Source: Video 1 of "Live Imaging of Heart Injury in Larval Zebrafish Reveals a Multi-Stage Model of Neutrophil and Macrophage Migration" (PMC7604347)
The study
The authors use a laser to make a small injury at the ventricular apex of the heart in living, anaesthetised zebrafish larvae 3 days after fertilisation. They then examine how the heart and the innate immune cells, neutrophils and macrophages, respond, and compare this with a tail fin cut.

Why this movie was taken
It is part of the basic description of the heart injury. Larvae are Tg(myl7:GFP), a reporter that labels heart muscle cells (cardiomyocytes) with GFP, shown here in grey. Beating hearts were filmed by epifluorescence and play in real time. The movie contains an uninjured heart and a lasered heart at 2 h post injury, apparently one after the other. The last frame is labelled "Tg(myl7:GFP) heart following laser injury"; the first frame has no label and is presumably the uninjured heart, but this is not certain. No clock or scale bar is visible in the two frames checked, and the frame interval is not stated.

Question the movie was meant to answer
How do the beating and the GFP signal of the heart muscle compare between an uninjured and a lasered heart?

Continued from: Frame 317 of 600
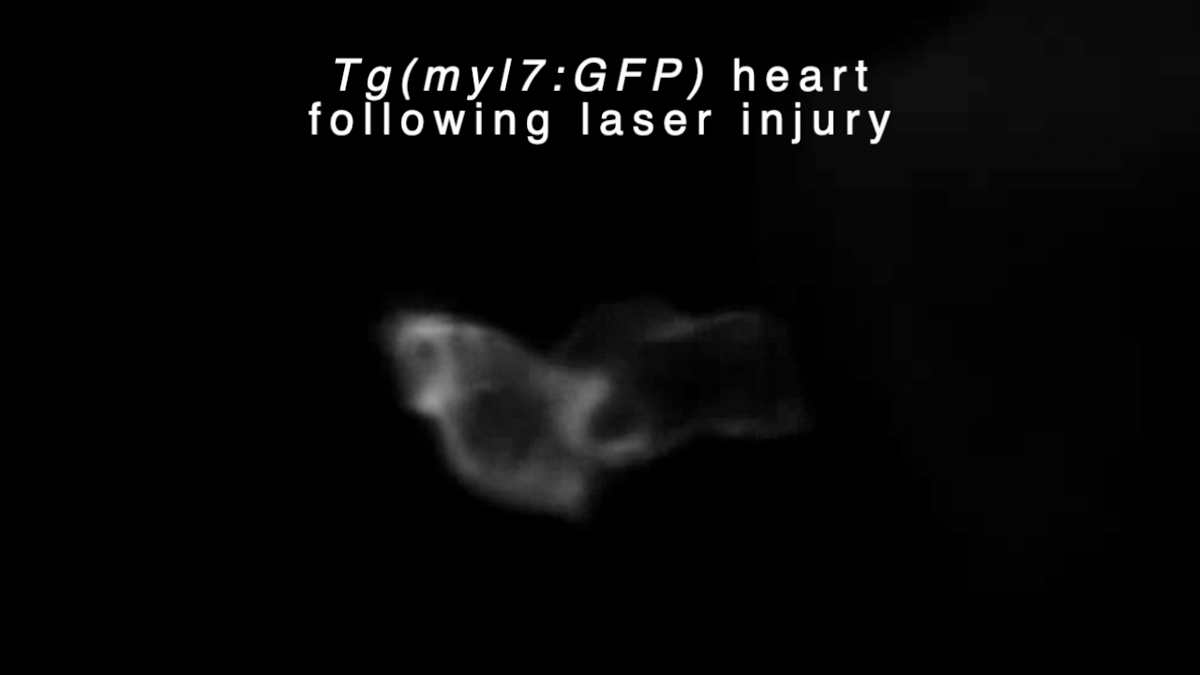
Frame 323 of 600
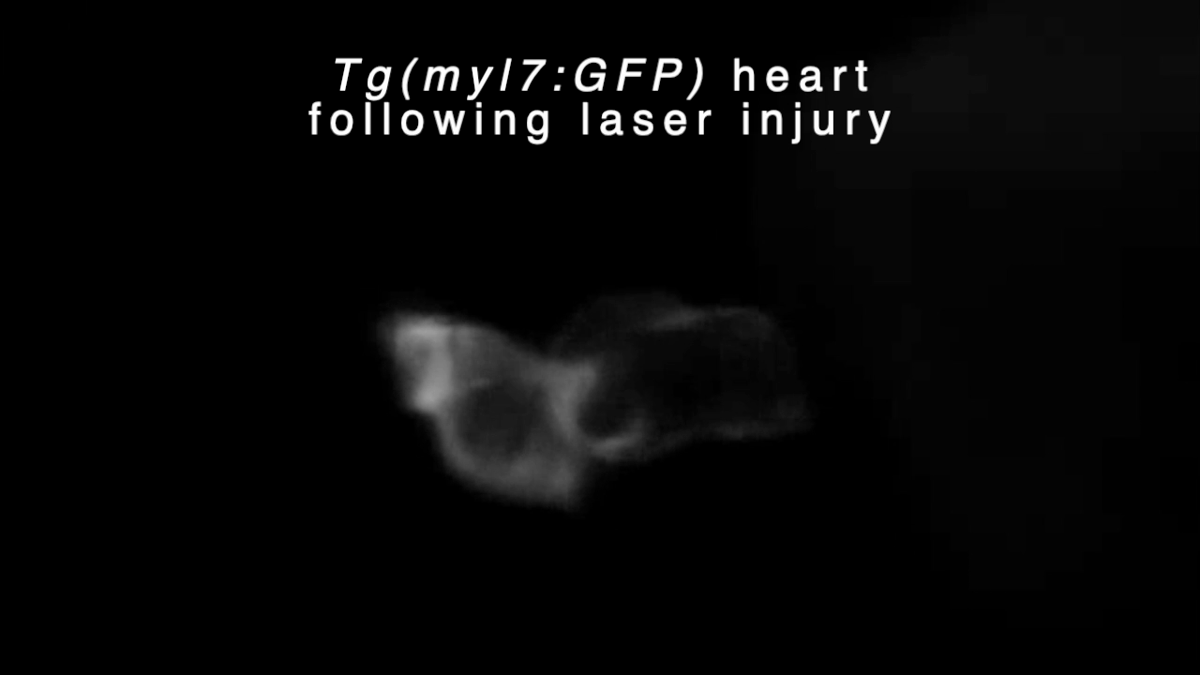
The lasered heart is making a small ventricular squeeze while its atrium refills, so the two chambers still alternate. The atrial wall facing the yolk changes from flattened to rounded and the roof rises slightly, as expected when thin, relaxed muscle stretches around returning blood. Meanwhile, the blunt ventricular end draws in a little, the lumen narrows slightly, and the canal muscle shifts toward the ventricle, perhaps helping to enlarge the atrium. Pacemaking and atrioventricular conduction are therefore probably at least partly intact.

The clearest change is at the outflow end, where a small dark space fills with GFP signal. Cardiomyocytes at the ventricular base probably shorten and thicken around it, although muscle moving into focus could look the same. The angular apical edge keeps its shape with no bright rim returning, which fits apical muscle that is lost, bleached or contracting little, but it could still be pulled passively by its neighbours.

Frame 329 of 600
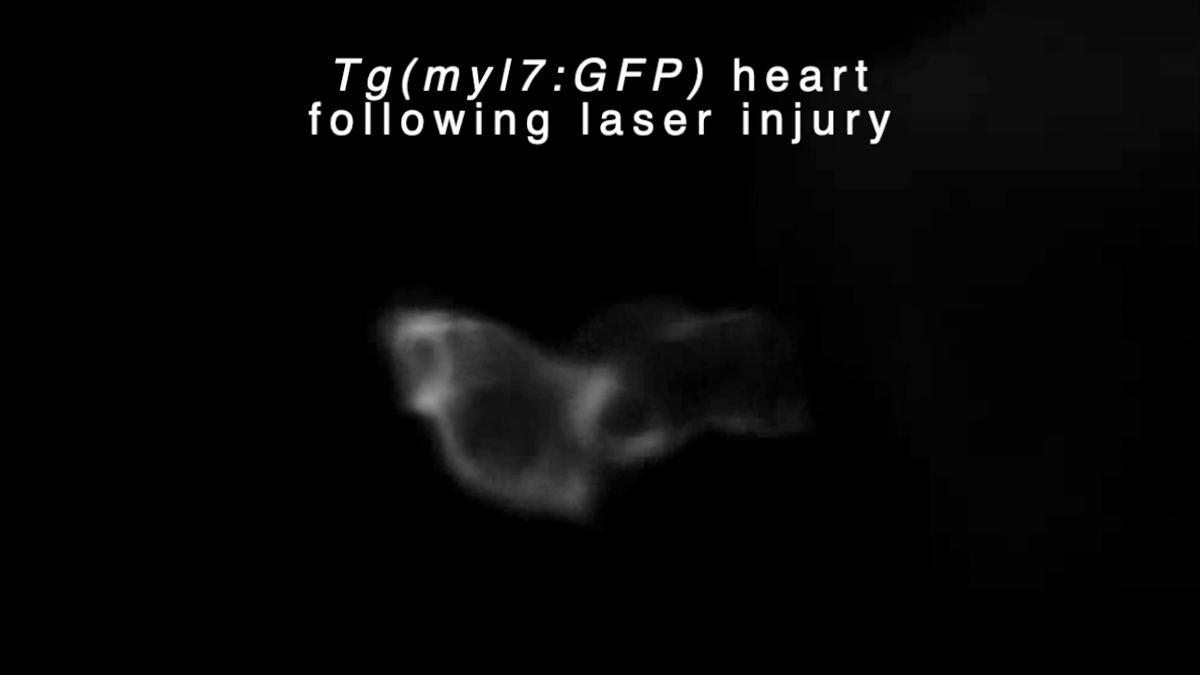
The lasered heart completes a filling phase in the normal order. The atrium squeezes first, brightening as its roof sinks and its yolk-facing wall and floor shift, while the ventricular lumen begins to open. The ventricle then reaches its fullest shape, with a larger, rounder lumen, a thinner, dimmer wall and the blunt end pushed outward, as the atrial signal fades again. Pacemaking and atrial contraction therefore still deliver blood across the canal.

At full ventricular size, the canal's two sides become brighter and more compact, as in the uninjured heart, so canal cardiomyocytes are probably still contracting between the chambers. The dark space near the outflow reopens, which fits relaxing basal muscle around a cavity, though focus could contribute.

The angular apical edge remains without a bright rim even when filled; its outward movement is probably passive, pushed by blood, so it does not show whether apical cardiomyocytes can contract.

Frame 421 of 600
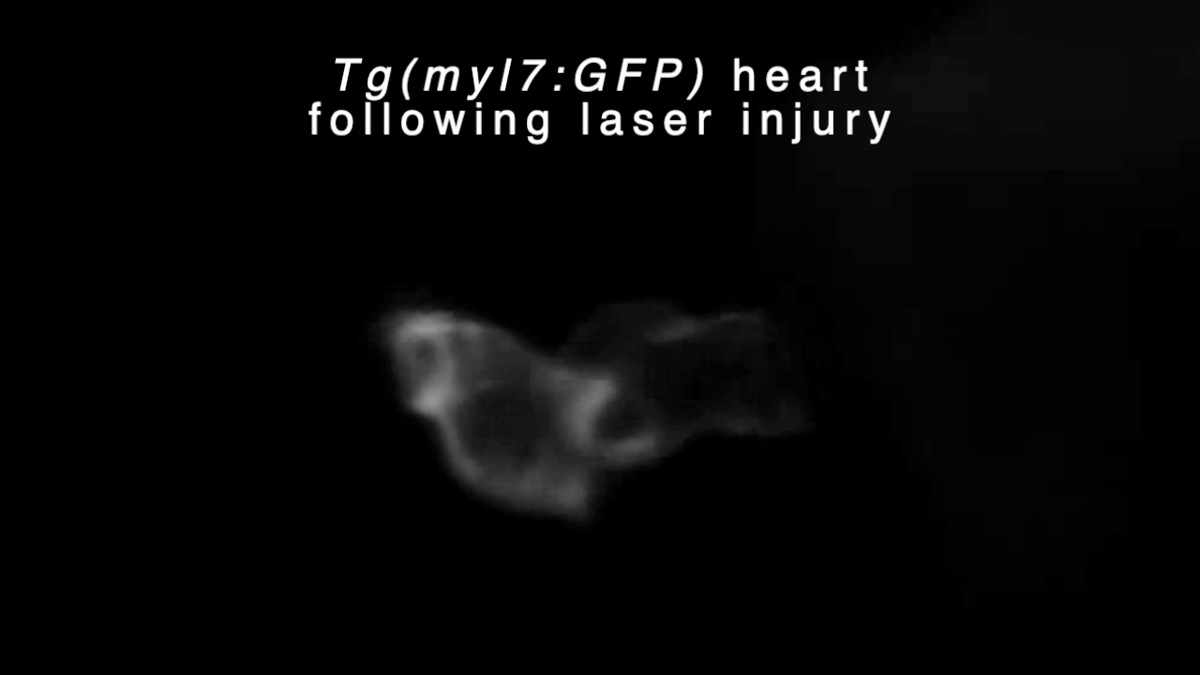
The lasered heart keeps repeating the same shallow beat, about 15 frames long, so its pump seems neither to recover nor to fail further over this stretch. In the latest cycle the atrial roof rises slightly while the ventricle is contracted and sinks back as the ventricle fills, so pacemaking and conduction across the canal are probably still driving alternating chambers.

How the ventricle squeezes is now clearer. Its lumen narrows mainly as the surrounding wall thickens and the canal muscle shifts toward it, while the outflow end hardly moves. The blunt apical end is drawn in with every beat, but largely as a block, with much less local shortening than the uninjured apex shows. A well-defined dark lumen remains at peak contraction, unlike the smaller, less distinct one in the uninjured heart, so it probably ejects less blood, although view and focus differ between animals. Muscle around the mid-ventricle and canal seems to do most of the work, perhaps because the apical muscle is dead or uncoupled.

The dark space at the outflow end closes in each squeeze, supporting rhythmic basal contraction. No bright apical rim has returned.

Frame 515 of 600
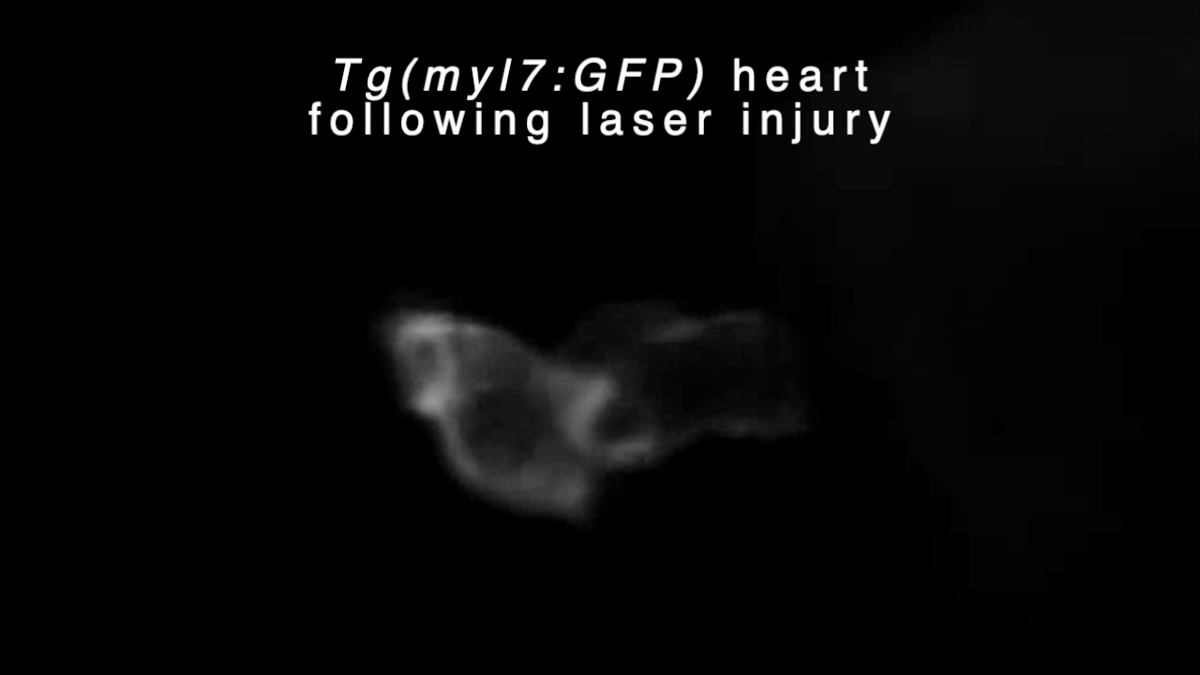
The lasered heart holds the same shallow, ordered beat: at a matching phase, early in the ventricular squeeze, its shape and GFP pattern are almost unchanged. Pacemaking and conduction therefore probably remain stable, and this short stretch shows neither spreading GFP loss nor a returning bright apical rim. A clear lumen still persists even at the tightest part of the cycle, supporting weak emptying.

The canal muscle gives the most new information. Its lower side dims and spreads as the atrium contracts and blood should be passing into the ventricle, then tightens into a bright, compact patch as the ventricle reaches its largest size, and stays bright through the squeeze. Stretch followed by active shortening would explain this, although focus could contribute. The two sides also come closer during the ventricular squeeze, when the lower side curves up and meets the upper one around a small dark gap. This link is dimmer than the bright joining band of the uninjured heart, but viewing angle could explain that, and with the valve tissue unlabelled, backflow cannot be inferred.

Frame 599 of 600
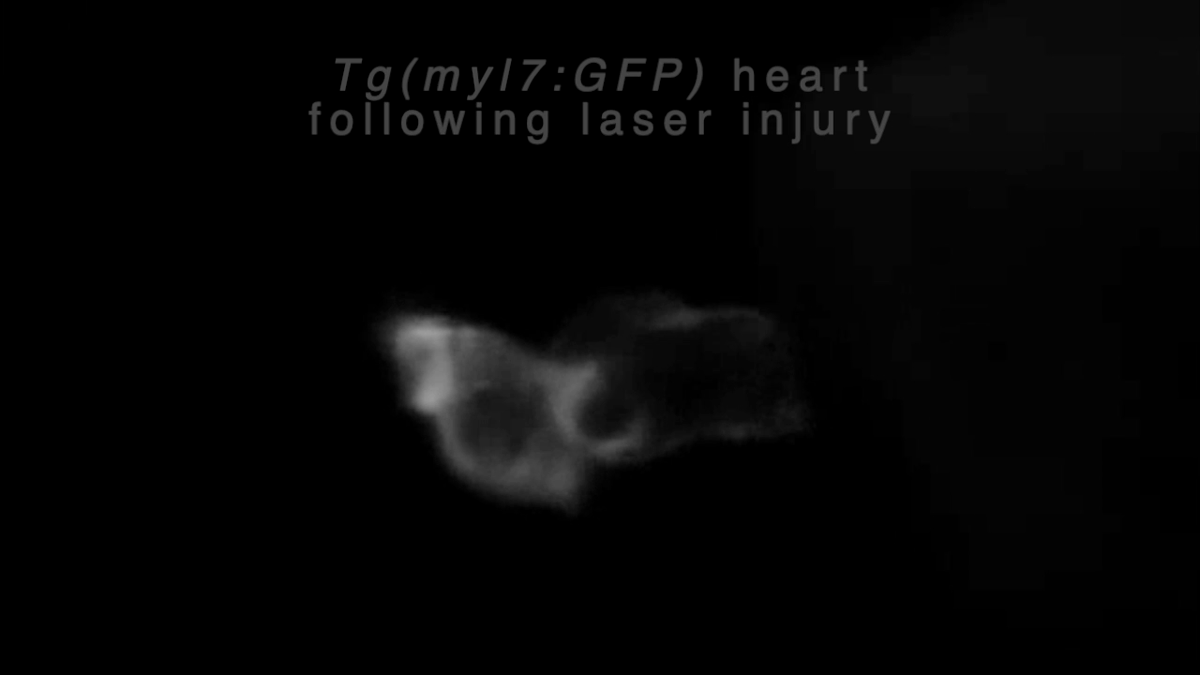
The lasered heart ends its record still beating in order, with the ventricle at or near its tightest squeeze. Its wall brightens, the dark outflow space fills with GFP signal, and the canal muscle moves toward the ventricle while the atrial roof sits high over the refilling chamber. The preceding beat again shows the atrium contracting before the ventricle fills, so pacemaking and atrioventricular conduction have probably survived the wound.

A round, dark lumen persists at this peak, supporting weaker emptying than in the uninjured heart: the ventricle's outline shrinks by roughly a sixth per beat, against about a quarter there. The blunt apical end is drawn inward mostly as a block, which fits its neighbours pulling it passively, though weak shortening of its own is not excluded. A dim curved band again links the canal's two sides.

The movie thus supports a local apical defect and shallower contraction within a preserved rhythm sequence. It cannot separate cardiomyocyte death from bleached GFP, or injury effects from differences in animal and view.

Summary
The larval heart pumps in relay: atrial muscle contracts first, excitation is delayed at the atrioventricular canal, then ventricular cardiomyocytes shorten and eject blood. The myl7 reporter shows this muscle, leaving blood and valve tissue dark.

In the uninjured heart (frames 1 to 300), the record opens in ventricular systole (frames 5 to 9). The atrium then shrinks and brightens as the ventricle fills (around frame 13), the ventricle is fullest at frame 15, and the atrium re-expands as the ventricle squeezes (frame 17). The cycle repeats about every 15 frames with a continuous GFP wall to the probable apex and no visible drift. At frame 299 the apex is drawn toward the outflow and the lumen is reduced.

From frame 301 a different, lasered heart is shown, at 2 h post injury according to the background. Its ventricle ends in a blunt, angular edge without a bright rim. The chambers still alternate, also about every 15 frames: the ventricle is fullest near frame 329 and tightly contracted at frame 599, but a round lumen remains. The pattern holds to the end, with neither recovery nor decline visible. Each beat is sampled by only about five distinct images, and without a frame interval these numbers cannot be turned into seconds.

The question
Largely answered for this pair. Both hearts keep atrial-then-ventricular beating, at almost the same rate if both clips play in real time, so pacemaking and conduction probably survive injury. The lasered ventricle contracts less: its outline shrinks by about 16% per beat against 25% in the uninjured heart, and its apical edge moves about 5% of ventricular length against 12% (compare frames 15 and 299 with 329 and 599). These are flat outlines in different views, so they are estimates, not ejection fractions. The direction agrees with other work on 3-day larvae, where ejection fraction at 2 h fell from 74% to 54% and was largely recovered by 6 h (PMC9616726). Another laser study also found a slower heart rate at 2 h (PMC3819623), which this pair does not show.

The GFP rim is continuous at the uninjured apex, but the lasered ventricle ends abruptly there throughout, consistent with local loss of GFP muscle. Muscle elsewhere remains labelled. The movie alone cannot distinguish dead cardiomyocytes from bleached GFP, but in the same kind of lesion the GFP-negative centre contained necrotic cells, cleared within about 2 h (PMC9616726), which favours death. With one heart per condition, different views and no pre-injury record, the laser cannot be firmly identified as the cause from this movie.

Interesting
Canal muscle is dim and spread while the atrium empties, brightens and compacts when the ventricle is full, before its wall draws in, and stays bright through the squeeze, in both hearts. Canal cardiomyocytes may contract in their own turn, narrowing the passage and limiting backflow. Confidence is moderate because tilt or focus could contribute. Fast light-sheet imaging with a calcium reporter and labelled endocardium would test this.

In the lasered heart, a small dark space near the outflow is open at filling (329) and filled with signal at contraction (599). Basal muscle may close around a cavity and compensate for a weak apex. The rhythmic change is clear; compensation is speculative, since a dim area also lies there in the uninjured heart. Three-dimensional strain maps before and after injury would test it.

The angular apical edge moves inward with each beat despite lacking a rim, but mostly as a block: the labelled muscle beside it shrinks in area by roughly 15% against about 40% at the uninjured apex. Surviving neighbours pulling on passive tissue is therefore the likelier reading, though weak contraction of border cells is possible. A second muscle label, a death marker, calcium imaging and a bleach-only control would separate these.

